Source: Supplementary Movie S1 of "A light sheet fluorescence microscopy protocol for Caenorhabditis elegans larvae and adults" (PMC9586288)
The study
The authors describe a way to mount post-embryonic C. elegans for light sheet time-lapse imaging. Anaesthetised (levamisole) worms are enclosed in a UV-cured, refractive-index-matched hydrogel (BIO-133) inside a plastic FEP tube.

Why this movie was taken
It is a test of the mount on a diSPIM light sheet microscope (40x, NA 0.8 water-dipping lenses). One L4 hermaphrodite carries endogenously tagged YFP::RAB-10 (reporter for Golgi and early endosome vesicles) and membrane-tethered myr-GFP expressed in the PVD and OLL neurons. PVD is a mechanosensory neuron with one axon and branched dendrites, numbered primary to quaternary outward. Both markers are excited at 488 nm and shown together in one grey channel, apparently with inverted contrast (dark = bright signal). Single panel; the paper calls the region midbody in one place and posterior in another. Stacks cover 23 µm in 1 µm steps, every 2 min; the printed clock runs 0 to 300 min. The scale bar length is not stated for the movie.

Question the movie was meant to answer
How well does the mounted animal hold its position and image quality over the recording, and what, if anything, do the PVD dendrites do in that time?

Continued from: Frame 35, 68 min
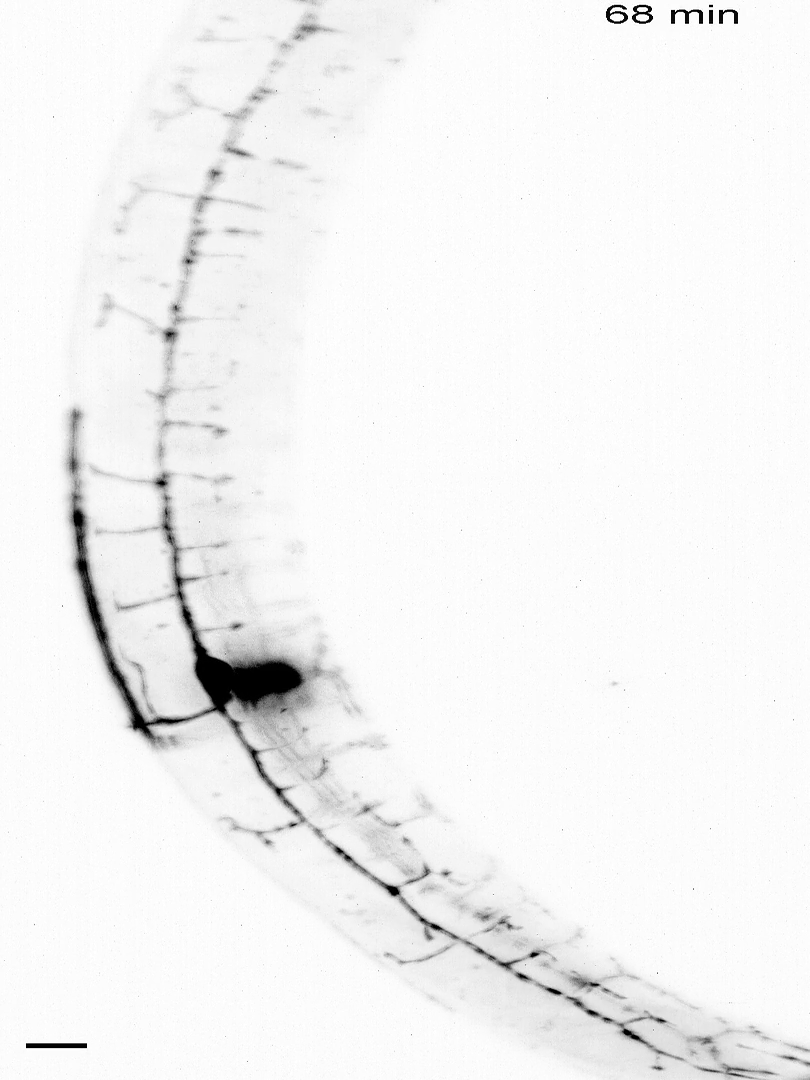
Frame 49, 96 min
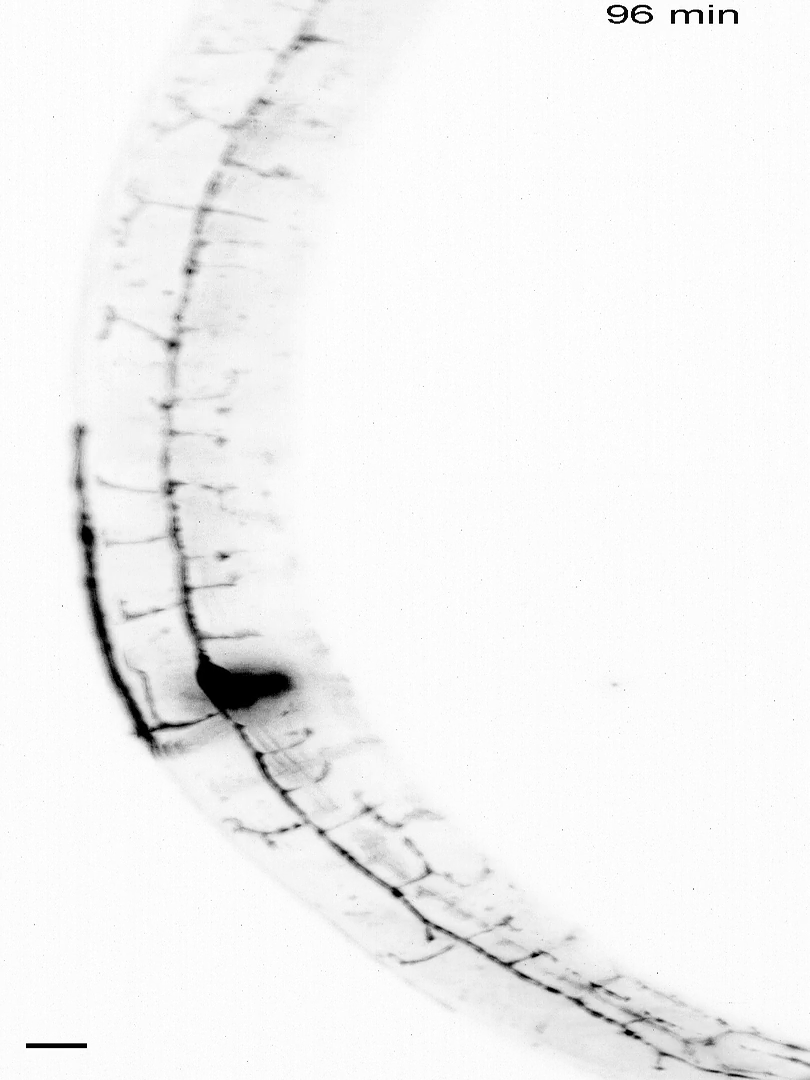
The worm spends most of this interval in its resting pose, so residual muscle activity is probably intermittent rather than continuous. The rest is broken at 74 min, when the body slides tailward with a slight roll and is back by 76 min, and by a smaller shift near 88 min. The PVD soma otherwise keeps its narrow waist against the deeper cell body until 94 min. By 96 min the worm slides tailward and rolls: the deeper cell body moves ventrally and merges with the soma, and the cord axon and the branch points ahead of the soma shift toward the tail, as at 74 min.

The quieter stretch from 76 to 94 min gives the cleanest growth test so far: dorsal and ventral secondaries keep their tips and forks through it, so the arbor shows no detectable remodelling over about 18 minutes, though slower growth remains possible. After the roll, the spindle-shaped spot ahead of the soma gives way to a thin dorsal branch joined to the primary dendrite, supporting its identity as part of that process. A neighbouring dorsal branch loses its stem and leaves a knob, again probably through altered depth.

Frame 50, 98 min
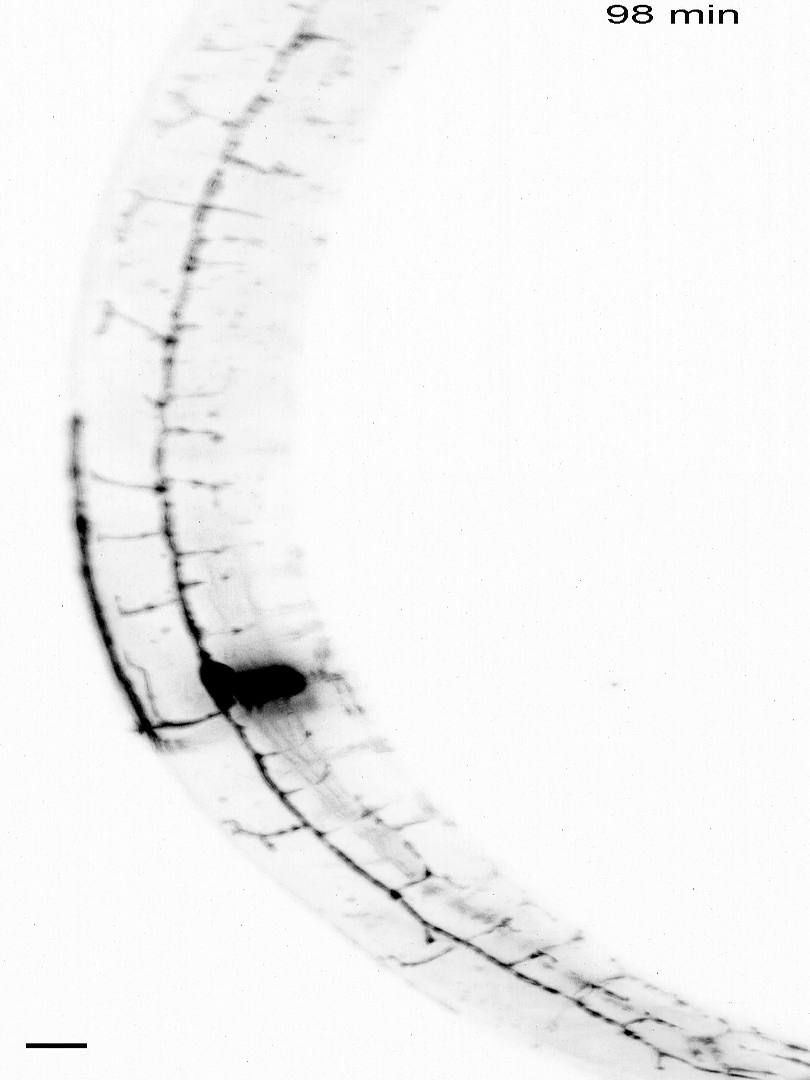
The worm springs back to the pose it held at 94 min, undoing the coupled roll and slide of 96 min. The deeper cell body moves dorsally and a narrow waist reopens between it and the PVD soma, while the axon's turn and the beads on the cord axon shift toward the head. Such a close return to the same pose fits elastic recoil of body and gel after a weak twitch, though no contraction is seen.

The surrounding detail returns with the pose. The deeper cell body sharpens, thin limbs reappear dorsal to it, and faint lengthwise striations beside the primary dendrite, probably body-wall muscle carrying RAB-10, come back into view. Ahead of the soma, the knob isolated at 96 min becomes part of a continuous thin secondary again, while the neighbouring dorsal branch returns to a stub and a spot, and hooked ones behind the soma lose much of their outline. These were all features of the earlier pose, so they reflect depth rather than dendrite loss. Ventral secondaries keep their forks and tips, and a small bead lies on the one just ahead of the soma.

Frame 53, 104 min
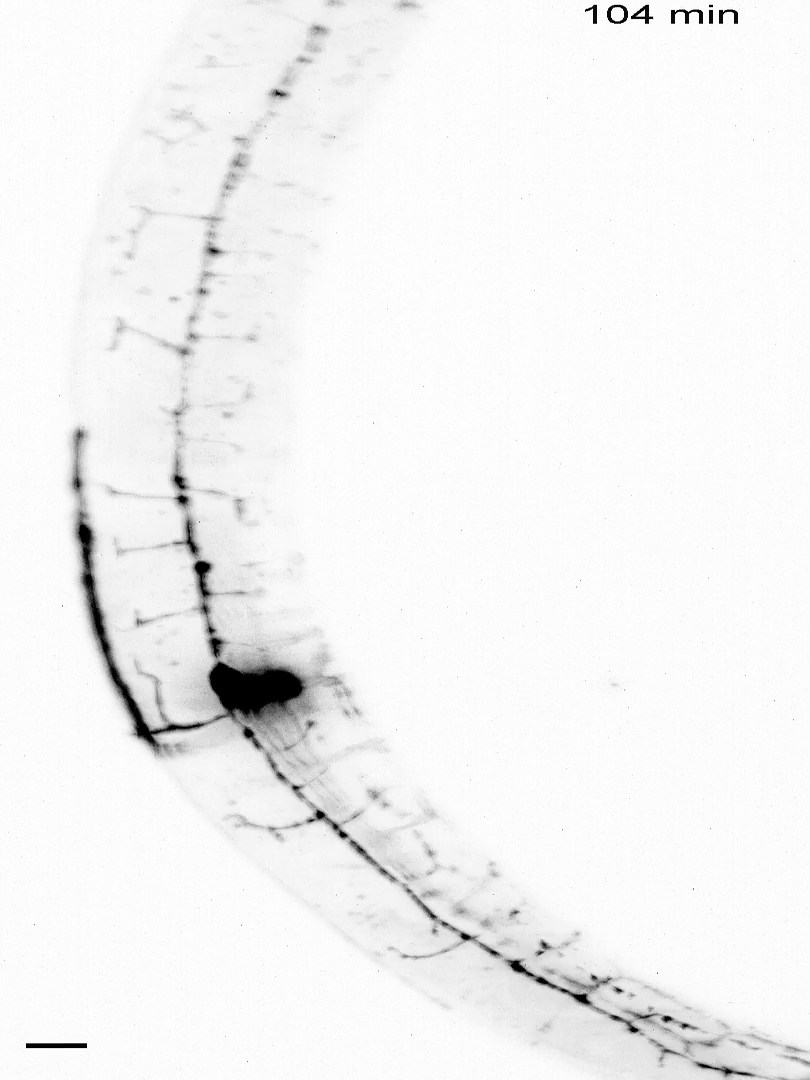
The worm rests for four minutes, then makes its largest roll so far within the last two. The PVD soma swings dorsally and merges broadly with the deeper cell body, the primary dendrite beside it moves about 20% farther from the cord axon, the fine process near the axon's turn opens away from the cord, and the cord axon's beads shift tailward. The rest and sudden step again fit intermittent weak muscle activity, though a sudden slip in the gel could look similar.

During the rest, a bead on the ventral secondary just ahead of the soma darkens while the pose hardly changes, so local pooling of membrane or RAB-10 vesicles is plausible there. With the roll, the dendrites rotate with the body wall. Ahead of the soma, two ventral secondaries now show short T-shaped ends, consistent with early tertiaries, but their appearance with the roll makes a new viewing angle likelier than growth. A dark bead on the primary dendrite there is probably a dorsal stub seen nearly end-on, although a RAB-10 cluster is possible. Behind the soma, a short ventral stub disappears and dorsal branches fragment, while the forked ventral secondary keeps its shape, so retraction is not demonstrated.

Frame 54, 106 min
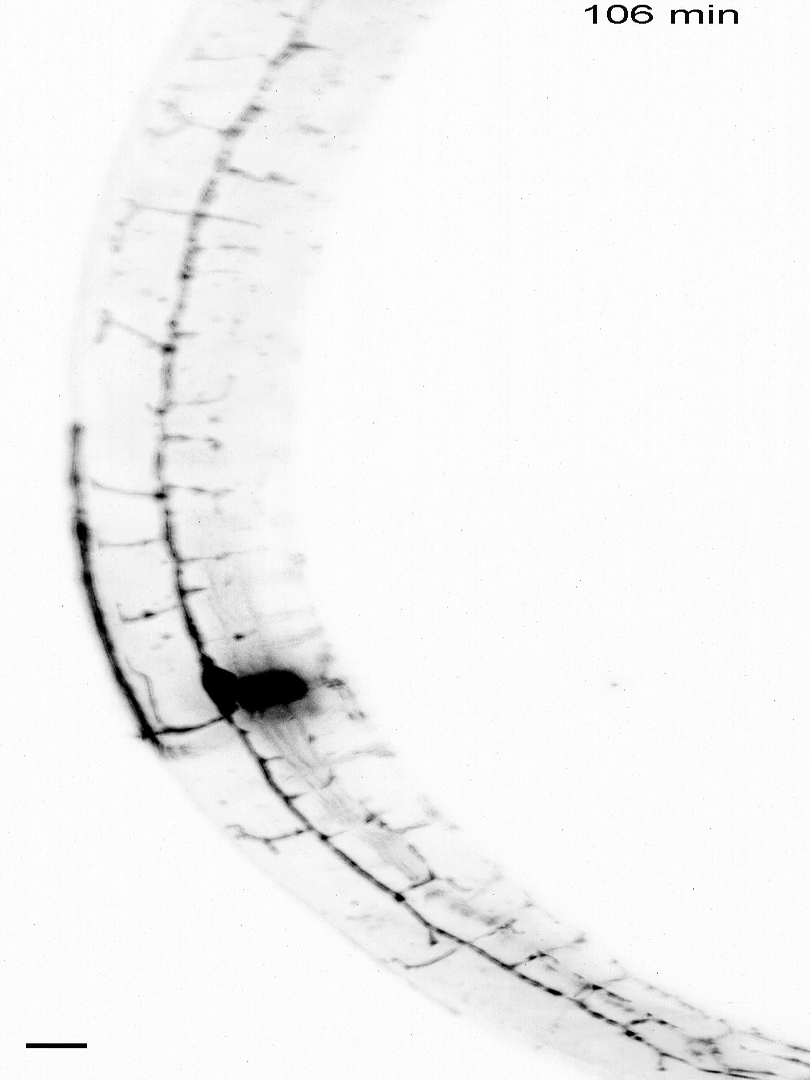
The worm rolls back outward within two minutes, with only a very slight headward slide, reversing the 104 min turn. The PVD soma and the primary dendrite ahead of it swing ventrally while the deeper cell body moves dorsally, reopening a narrow waist between them. The axon's turn at the cord barely moves. This quick return to almost the 102 min pose favours elastic recoil after a weak twitch over the gel slip I considered at 104 min.

The return also tests several branch changes. The dark bead on the primary dendrite gives way to a short dorsal stub nearby, supporting a branch seen nearly end-on rather than a RAB-10 cluster. The ventral stub behind the soma reappears, so it had not retracted, and dorsal secondaries there regain their stems. Ahead of the soma, one T-shaped ventral end fades and the other becomes an L, so neither was new growth. The bead on that L-shaped branch is dark again in the same place, so it is a stationary swelling rather than a travelling vesicle. Faint striations, probably muscle, return beside the primary dendrite ahead of the soma.

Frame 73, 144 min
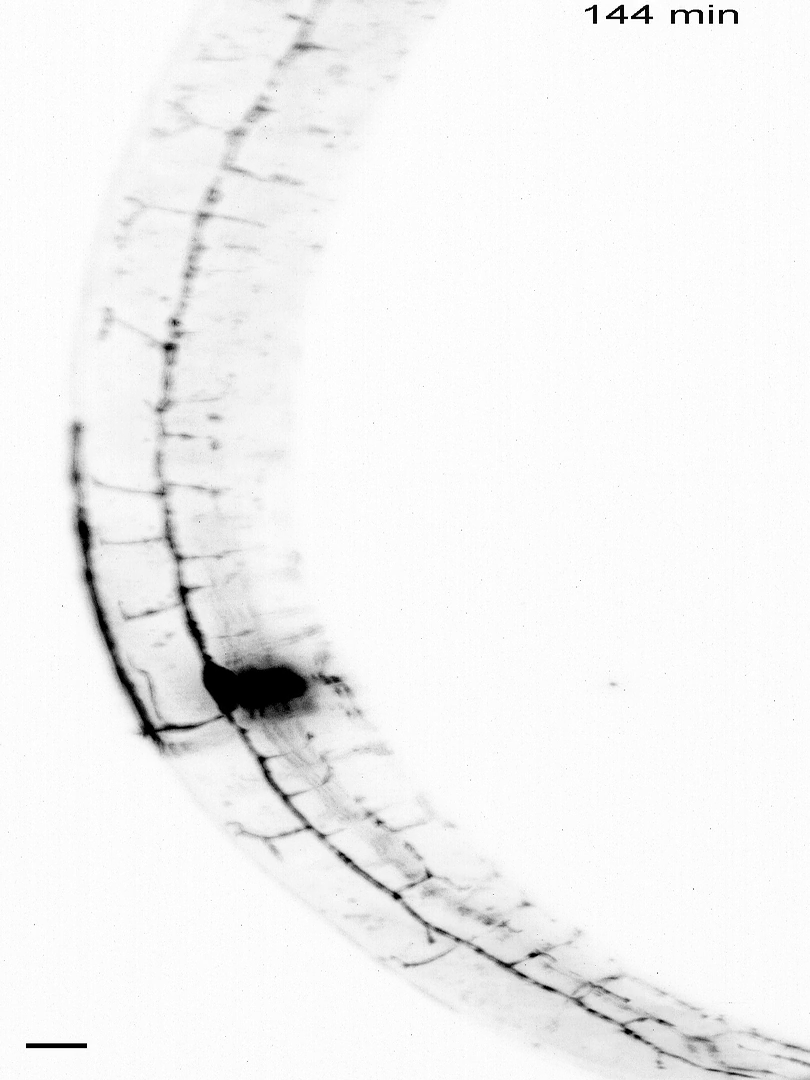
The worm enters its longest rest yet: after a small headward settling at 108 min, the PVD soma, deeper cell body and axon's turn hold nearly the same positions to 144 min, with no abrupt roll. Residual muscle activity has therefore eased or become rarer. Only the flank well ahead of the soma creeps slightly dorsally, probably through slow relaxation of tissue or gel.

With the pose this steady, most secondaries keep their branch points, lengths and forks, so large-scale growth or retraction is not happening here. Smaller changes do appear. The spindle-shaped spot ahead of the soma thins to a faint line early on and then nearly disappears, while the bead on the nearby ventral secondary dims by about 118 min and stays faint, leaving that branch's L-shaped tip intact. Without an obvious roll, local redistribution of membrane or RAB-10 vesicles is plausible, though a small depth change could do the same. Dorsal to the deeper cell body, the short base of two thin, dark-tipped limbs darkens steadily; if that cell is PDE, which has a short dorsal dendrite in other work (PMC3680500), the base could belong to it.

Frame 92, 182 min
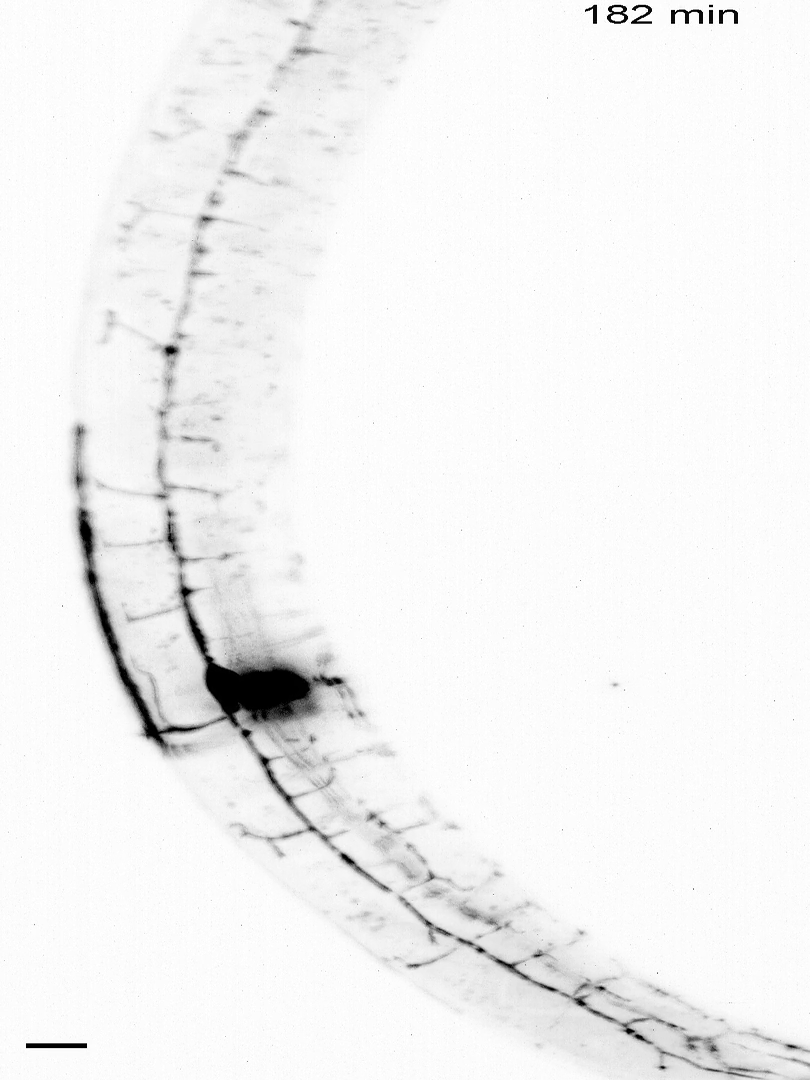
The worm stays at rest for another 38 minutes, extending the quiet spell to over an hour. The soma, deeper cell body and cord axon creep together slightly tailward, so the body is sliding a little rather than rolling, probably as gel or tissue relaxes.

In this steady pose, the arbor's plan persists but its contents appear to redistribute. The primary dendrite develops more distinct swellings separated by thinner stretches: one stands out behind the soma, while ahead of it a pair at a branch point becomes one larger bead. Moving RAB-10 vesicles or membrane pooling into varicosities could explain this, and mild stress from long immobilisation is possible.

Well ahead of the soma, small puncta begin to multiply across the body wall, while the most anterior forked ventral branch thins and loses its link to the primary dendrite. The puncta are probably RAB-10 endosomes outside PVD, since they lie away from its branches, although a depth change could expose them. Nearer the soma the hooked dorsal secondary keeps its length, and dorsal to the deeper cell body the two parallel limbs persist. Local remodelling is possible, but not yet separable from depth or bleaching.

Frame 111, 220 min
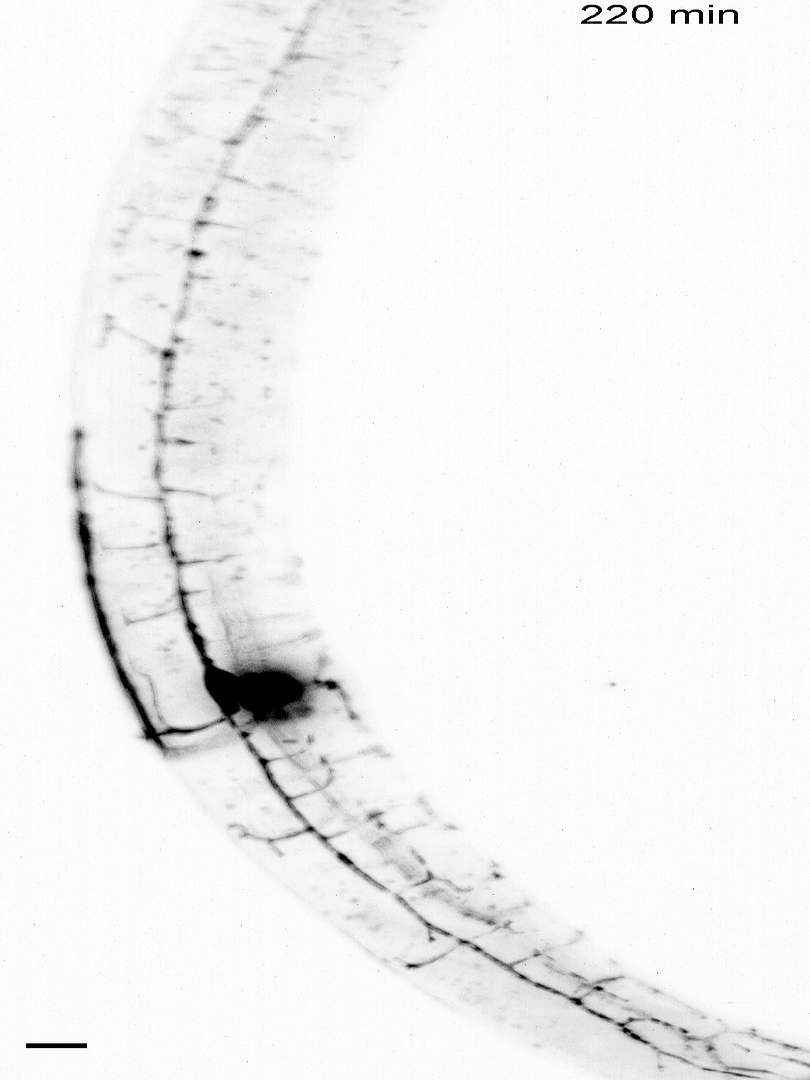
The worm stays quiet for another 38 minutes, so the earlier rocking does not resume. The soma, deeper cell body and cord axon keep nearly the same positions, without an evident roll.

In this steady pose the primary dendrite's contents keep redistributing: the swelling at the branch point ahead of the soma shrinks a little, while farther ahead a compact bead darkens by about 200 min and persists. Opposite changes along one dendrite are hard to explain by bleaching alone. Membrane pooling or RAB-10 vesicle movement is plausible, though no bead is seen travelling. Puncta keep multiplying across the body wall, most clearly well ahead of the soma, where two forked ventral secondaries fade and break up among them. RAB-10 endosomes may be accumulating in the epidermis, but a change of focus could affect both.

Dorsal to the deeper cell body, the two parallel limbs come to overlap as one knobbed process by about 206 min, so its firmer look need not mean a maturing branch. Ahead of the soma, the hooked dorsal secondary shortens to a stub but leaves its end knob in place, so lost continuity is likelier than retraction. Behind the soma, ventral secondaries keep their forks and one gains a darker tip.

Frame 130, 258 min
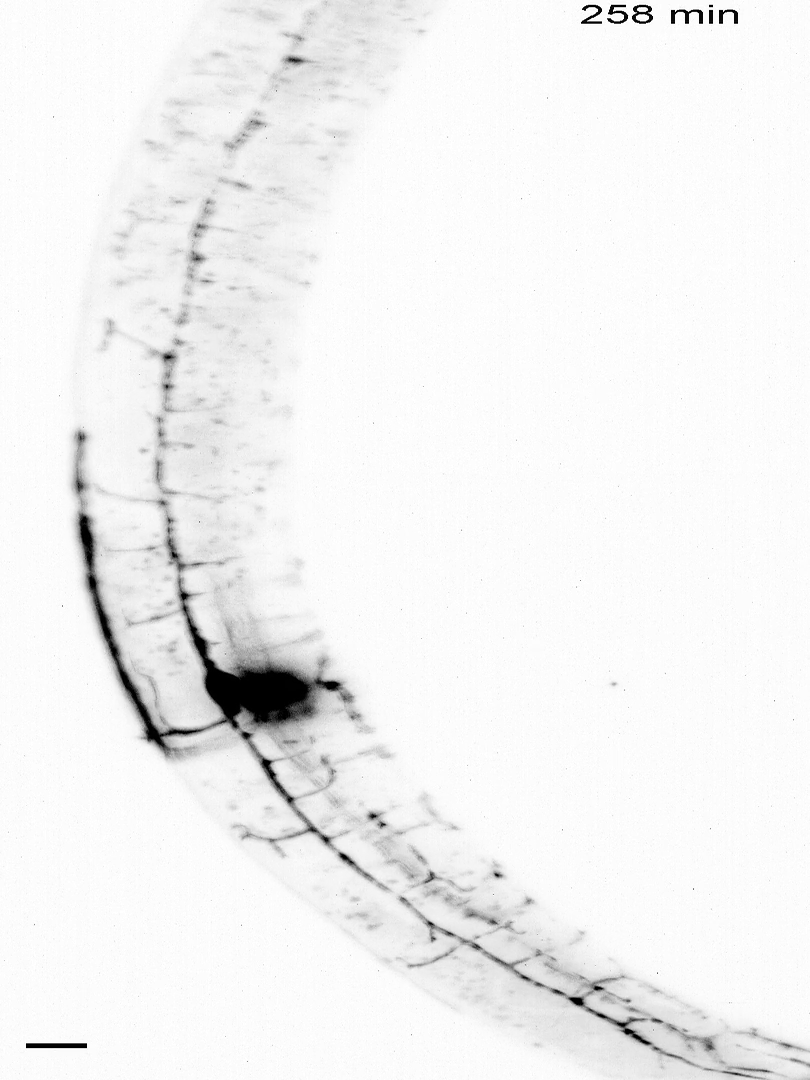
The worm stays quiet around the PVD soma, which keeps its narrow waist against the deeper cell body, apart from slight brief movements near 240 and 256 min. Well ahead of the soma, the primary dendrite comes to look like short oblique dashes, already evident by 252 to 254 min and still there at 258 min. Because the pattern outlasts any one movement, a dendrite crossing depth steeply is likelier than motion during a stack, and a severed dendrite is unlikely.

Puncta grow denser over the anterior body wall and now also on the ventral side near the soma, while the anterior secondaries stay faint among them. RAB-10 endosomes gathering in the epidermis would fit, but the shared channel cannot confirm it.

Dorsal to the deeper cell body, a short forward arm that was already faint before darkens by about 240 min, and the tailward limb shows beyond its knob. Slow extension is possible, though that flank could also be rising into focus. The compact anterior bead is dark at 252 min but weaker by 258 min, close to the slight movement, so redistribution there is uncertain. Behind the soma, a ventral secondary's darkened tip fades but its length hardly changes, so this is not clear retraction.

